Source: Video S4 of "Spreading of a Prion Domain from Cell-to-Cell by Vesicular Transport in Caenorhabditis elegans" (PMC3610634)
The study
The authors express versions of NM, the prion domain of the cytosolic yeast protein Sup35, in the nematode Caenorhabditis elegans, and examine how the protein behaves in living tissues and how it affects the animal.

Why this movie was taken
It is live imaging of R2E2, a version of NM with an expanded oligopeptide-repeat region, chosen because this expansion increases spontaneous prion formation in yeast. R2E2 is fused to red fluorescent protein (RFP) and expressed from the myo-3 promoter, which is specific for body wall muscle cells. Red therefore reports where the tagged protein is; there is no second marker. In general, these muscle cells lie in four longitudinal bands along the worm. According to the methods, animals were mounted on agarose and immobilised with levamisole. Single panel, Leica SP5 confocal: 53 z-stacks of a 3 µm thick section (7 planes, 0.5 µm apart), one stack every 5.3 s, about 4.6 min in all. Each movie frame probably shows one stack as a projection, but this is not stated. No scale bar or clock is given.

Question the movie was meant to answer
How is the red-labelled protein distributed in and around the muscle cells, and does that distribution change over time, and if so, how and where?

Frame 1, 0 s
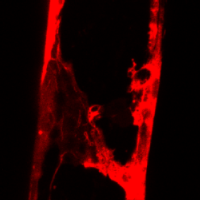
The system is the body wall muscle of an immobilised worm. In general, each of these mononucleate cells keeps its contractile lattice against the body surface and its nucleus and mitochondria in an inward-facing belly, and sends thin arms to the nerve cord for synaptic input. Here the muscle makes R2E2-RFP, an aggregation-prone yeast prion domain with no native role in the worm. A freely soluble protein should fill the cytosol evenly, whereas an assembling one, or one captured by the cell's clearance pathways, should concentrate in aggregates or membrane compartments. The movie asks which occurs, and whether the protein moves.

At the start, R2E2-RFP is very unevenly distributed. Muscle along both body edges is loaded to detector saturation, which hides any assemblies inside, while an adjoining stretch holds far less, so protein level or section depth probably differs. Rounded dark spaces in the loaded cytoplasm are probably excluded organelles or vacuoles. A ragged, loaded extension reaches inward from one band. Beside it, the dim region contains fine threads, small loops and a few puncta, and a long thin process runs beyond it. These could be tubular vesicles, membrane folds or muscle arms; one frame cannot separate them, or show whether dim areas belong to muscle.

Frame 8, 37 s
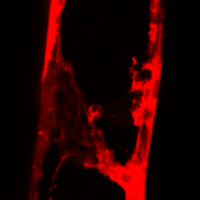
R2E2-RFP in the dim region is carried by flexible structures that remodel within seconds, while the muscle around them holds still. Beside the inward extension, a short rod becomes branched by 5 s, closes into a small triangle by about 11 s, and is a loop with a wavy tail by 37 s. The long process's inner end forks by 21 s, and by 32 s one arm runs toward the extension where a separate fragment had lain, as if the two had joined. A ring-like loop forms around a dark space nearer the opposite muscle edge. The bright punctum at that edge and the dark spaces in loaded muscle barely shift, so body movement cannot explain this.

Such bending argues against rigid prion fibres and, for these short structures, against muscle arms. It fits membrane tubules. In other work, R2E2 sits in elongated vesicles of the autophagy-lysosomal pathway (PMC7464663), and fly muscle has tubular lysosomes that extend, retract, fuse and split (PMC4574298). Movement through the thin section could mimic some lengthening, and the extension's broad foot already dims by about 40%, so slow focal change is possible. The long process's identity stays open.

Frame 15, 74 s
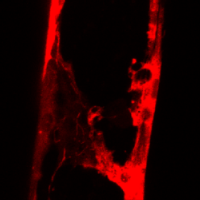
R2E2-RFP stays in a membrane-like network whose pieces now change partners, while its bulk distribution in muscle changes little. Beside the inward extension, the loop with its wavy tail opens into a stepped arch by 42 s. In the same step, the arm that the long process had sent toward the extension parts from it, and by 48 s that arm and the arch form one long, bent tubule. The process's freed inner tip now points along the body axis while its shaft holds course, suggesting an anchored shaft with a mobile end. The bent tubule keeps changing outline, and a short oblique thread and scattered pieces remain at 74 s. The thread above gains a side branch by about 42-48 s and ends as a fork. Frames 5 s apart cannot separate true fusion and fission from crossing or leaving the section.

Such repeated bending and branching strengthens the case for tubules, probably moved or pulled along microtubules, over rigid fibres. The ring-like loop persists but narrows, so some compartments are more stable. Rounded dark spaces in loaded muscle largely persist.

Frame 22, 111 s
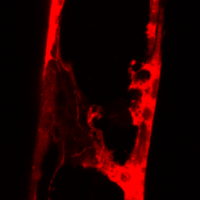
R2E2-RFP-bearing tubules now elongate into longer, smoother runs, so the network favours extension over this interval. The forked thread loses its fork by about 85 s and becomes one long tubule along the body axis, with a hooked upper end by 101 s. The long process's inner segment more than doubles in length between 74 and 85 s, reaching beside the ring-like loop, draws back by 95 s and extends again at 106 s, while its outer shaft stays anchored. Such to-and-fro growth suits a tubule on a track better than a fixed muscle arm. Near the base of the inward extension, the short oblique thread begins lengthening at about 101 s and meets the extension by 106-111 s. Motor pulling or end-to-end fusion could do this, as could a tubule settling into the section.

At the extension's inner edge, a punctum present until 95 s gives way by 101 s to a thin strand, which by 111 s links the extension to the rounded lobe above it. A vesicle may have drawn out into a tubule, suggesting puncta and tubules can interconvert, though the punctum may simply have left. The punctum at the opposite muscle edge dims gradually. Bulk loading of the muscle changes little.

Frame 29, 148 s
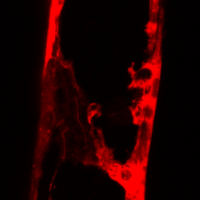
R2E2-RFP-bearing tubules now change partners: earlier extension gives way to bridging, then shortening. The oblique tubule that met the inward extension at 111 s reaches the bend of the long process at 117-122 s, making one line across the dim region. By 127 s its other end joins the long axial tubule above through a new upright thread, while its contact with the long process weakens and is lost by 132 s. The joined line is broken at 138 s, restored at 143 s, and by 148 s its lower part has gone, leaving faint puncta. Tubular lysosomes in fly muscle form and retract such connections (PMC4574298), although crossing tubules within the section could look the same.

Nearer the opposite muscle edge, the ring-like loop gives way to a short oblique thread by 138 s. The long process's inner segment about doubles in length between 122 and 132 s, then hooks over as a gap opens at its bend by 143-148 s. My "anchored shaft with a mobile end" may therefore be two abutting tubules. The strand to the rounded lobe fades by 148 s, the extension's foot loses about half its signal, and a second dark space opens beside an older one in loaded muscle, so slight focal drift may contribute to these losses.

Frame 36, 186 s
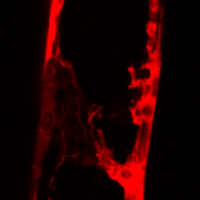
R2E2-RFP-bearing structures now rejoin and branch. The long process's two segments, separated at its bend until about 159 s, form one continuous line by 170 s and stay joined to 186 s. Its inner tip meanwhile loses its hook and straightens along the body axis. The restored line keeps the old shaft's course, so my "two abutting tubules" reading is no stronger than one process whose bend briefly left the section.

At that bend, a fragment visible nearby at about 180 s becomes a side branch by 186 s. It crosses the dim region and bends faintly toward the lower end of the long axial tubule, nearly the route of the bridge at 117-122 s, so such contacts may form repeatedly along a preferred path. The short oblique thread persists to 180 s, then is replaced by a faint axial thread just above the process. Swinging or joining within one 5 s step fits motor-driven tubules docking or fusing, but overlap within the section could look the same.

Loaded muscle changes more slowly. The rounded lobe and the extension's foot dim faster than neighbouring muscle, and the opposite band's inner outline shifts slightly, which suggests focal change on top of bleaching rather than protein loss.

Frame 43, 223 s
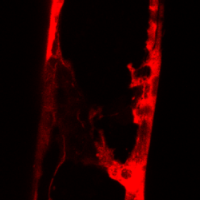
R2E2-RFP-bearing tubules now mostly shorten and disconnect. The side branch at the long process's bend stays attached to 196 s and has let go by 201 s, so that contact lasted about 10 s. The freed piece hangs for a moment as a faint curved line from the lower end of the long axial tubule at 207 s, and only puncta remain by 217 s. The axial tubule stays extended until about 212 s, then loses length and by 223 s is a short, bent piece. Fission or retraction along cytoskeletal tracks could explain this, as could tubules sinking out of the section.

The long process stays joined through its bend, which favours one continuous process over my "two abutting tubules". Its inner segment, however, lengthens by 196 s, apparently taking in the faint axial thread above it, and draws back by 207 s, which suits a long tubule better than a muscle arm. A new axial tubule brightens at the opposite muscle edge from 196 s.

In loaded muscle, two neighbouring dark spaces run together at about 191-196 s, perhaps fusing vacuoles or a change of focal level. The lobe and dim region fade gradually, so bleaching or focal drift probably adds to the losses.

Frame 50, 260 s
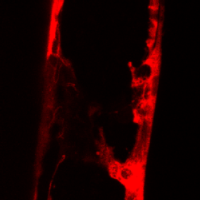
R2E2-RFP-bearing structures now break apart beside the inward extension while new tubules show up nearer the opposite muscle edge. The long process is one line until 238 s, its inner tip lengthening and hooking over. By 244 s it has broken just inward of its bend. The gap widens as the outer piece draws back to the bend and ends in a bulbous tip, and the inner piece is only a small branched remnant at 260 s. The earlier gap opened on the shaft side of the bend, so the break point is not fixed. This weakens my "two abutting tubules" reading and fits a long tubule that can split at different places, although part of it could have left the section.

Along the inner edge of the dim region, where a punctum sat at 223 s, a branched thread forms by 254 s and is hooked by 260 s, again suggesting that vesicles can draw out into tubules. The bent piece by the rounded lobe fades out and the lobe dims, so a slight focal tilt may exaggerate this shift in activity.

Loaded muscle mostly keeps its layout, and a punctum on the extension's flank stands out as its surroundings dim. Since the start, the extension's foot has lost over 90% of its signal and a nearby muscle column only about a fifth. Uniform bleaching cannot explain that, so focal change or real redistribution must add to it.

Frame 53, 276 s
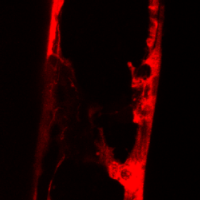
R2E2-RFP-bearing tubules keep refolding to the end of the recording, in a dim region with little bulk protein. The hooked thread at that region's inner edge is wavy at 265 s, folds into a short hairpin by 270 s, and by 276 s lies along the body axis with a punctum on it. Such refolding again fits a flexible membrane tubule rather than a rigid fibre, and the punctum may be a swelling or a docked vesicle. A faint axial thread beside the rounded lobe shows from about 265 s.

The branched remnant becomes a longer, curved thread by 276 s, while the long process loses its bulbous tip and tapers toward it. They do not visibly rejoin, so docking remains a guess.

The inward extension, its punctum and the beaded strand from the lobe to the muscle hold still, ruling out whole-tissue movement. Cargo motion is thus confined to thin structures. Their lysosomal or autophagic identity, and any transfer between cells, cannot be shown without a second marker.

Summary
Body wall muscle makes R2E2-RFP, a foreign prion domain that can stay soluble, assemble, or be captured by membrane compartments. Here a large pool fills some muscle to saturation around excluded spaces, while thin structures in an adjoining dim region carry a small, mobile fraction. These structures bend and close into loops by 37 s, trade partners at 42-48 s, and lengthen between 80 and 111 s. One bridges from the inward extension to the long process at 117-122 s, joins an axial tubule by 127 s, breaks at 138 s and rejoins at 143 s. A similar bridge forms at 186-196 s. The long process's inner segment repeatedly extends and draws back, rejoins at its bend by 170 s and breaks by 244 s; threads still refold at 276 s. This fits membrane tubules better than rigid fibres. They are probably endolysosomal or autophagic, as other work on R2E2 reports (PMC7464663). The loaded pool changes more slowly and unevenly: the opposite band's saturated end recedes, the inward extension's foot loses over 90% of its signal and the rounded lobe about 80%, against about 20% in a nearby muscle column. Bleaching alone cannot explain that; focal drift probably contributes.

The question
The movie answers partly. R2E2-RFP is distributed unevenly: dense in loaded muscle and its inward extension, and sparse in the dim region, where it marks threads, loops and puncta (0 s). The distribution changes mainly in those threads, within one or two 5 s steps; 0, 74, 148, 223 and 276 s show different arrangements along similar routes. Loaded muscle mostly keeps its layout, but saturation could hide internal movement, and the uneven fading cannot be read as protein loss. The frames cannot prove fusion or fission, identify the compartments, or show whether the threads lie in muscle or a neighbouring tissue. Other work reports R2E2 transfer from muscle to muscle and other tissues (PMC7464663), but none is demonstrated here.

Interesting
1. Threads repeatedly occupy the same routes in the dim region: axial ones (74, 148 and 223 s) and a crossing bridge (117-122 and 186-196 s). They may follow stable microtubule tracks; moderately likely, since tubular lysosomes in fly muscle need microtubules but not actin (PMC4574298). Imaging labelled tubulin and briefly depolymerising microtubules would test this.

2. A rounded compartment at the base of the inward extension becomes sharply outlined, with spots of R2E2-RFP inside (148-276 s), and a second rounded body appears beside it (223-276 s). Further along the loaded muscle, two dark spaces run together (191-196 s). These could be degradative vacuoles, some holding the protein, or the first could be a nucleus; low confidence, since focal drift could reveal any of them. A DNA dye, LMP-1 and LGG-1 markers and deeper stacks would separate these options.

3. The loaded muscle's ragged inner projections form a bright bulb (64-106 s) that shrinks by 148 s, then a knob-ended protrusion (191-276 s). This could be membrane remodelling or an early step in shedding material, since worm muscle can pinch off large vesicles called exophers (PMC8339713). Confidence is low, as no release is visible and drift could reshape the outline. A muscle membrane marker, compared with RFP alone and unmodified NM, would show whether R2E2 drives it.

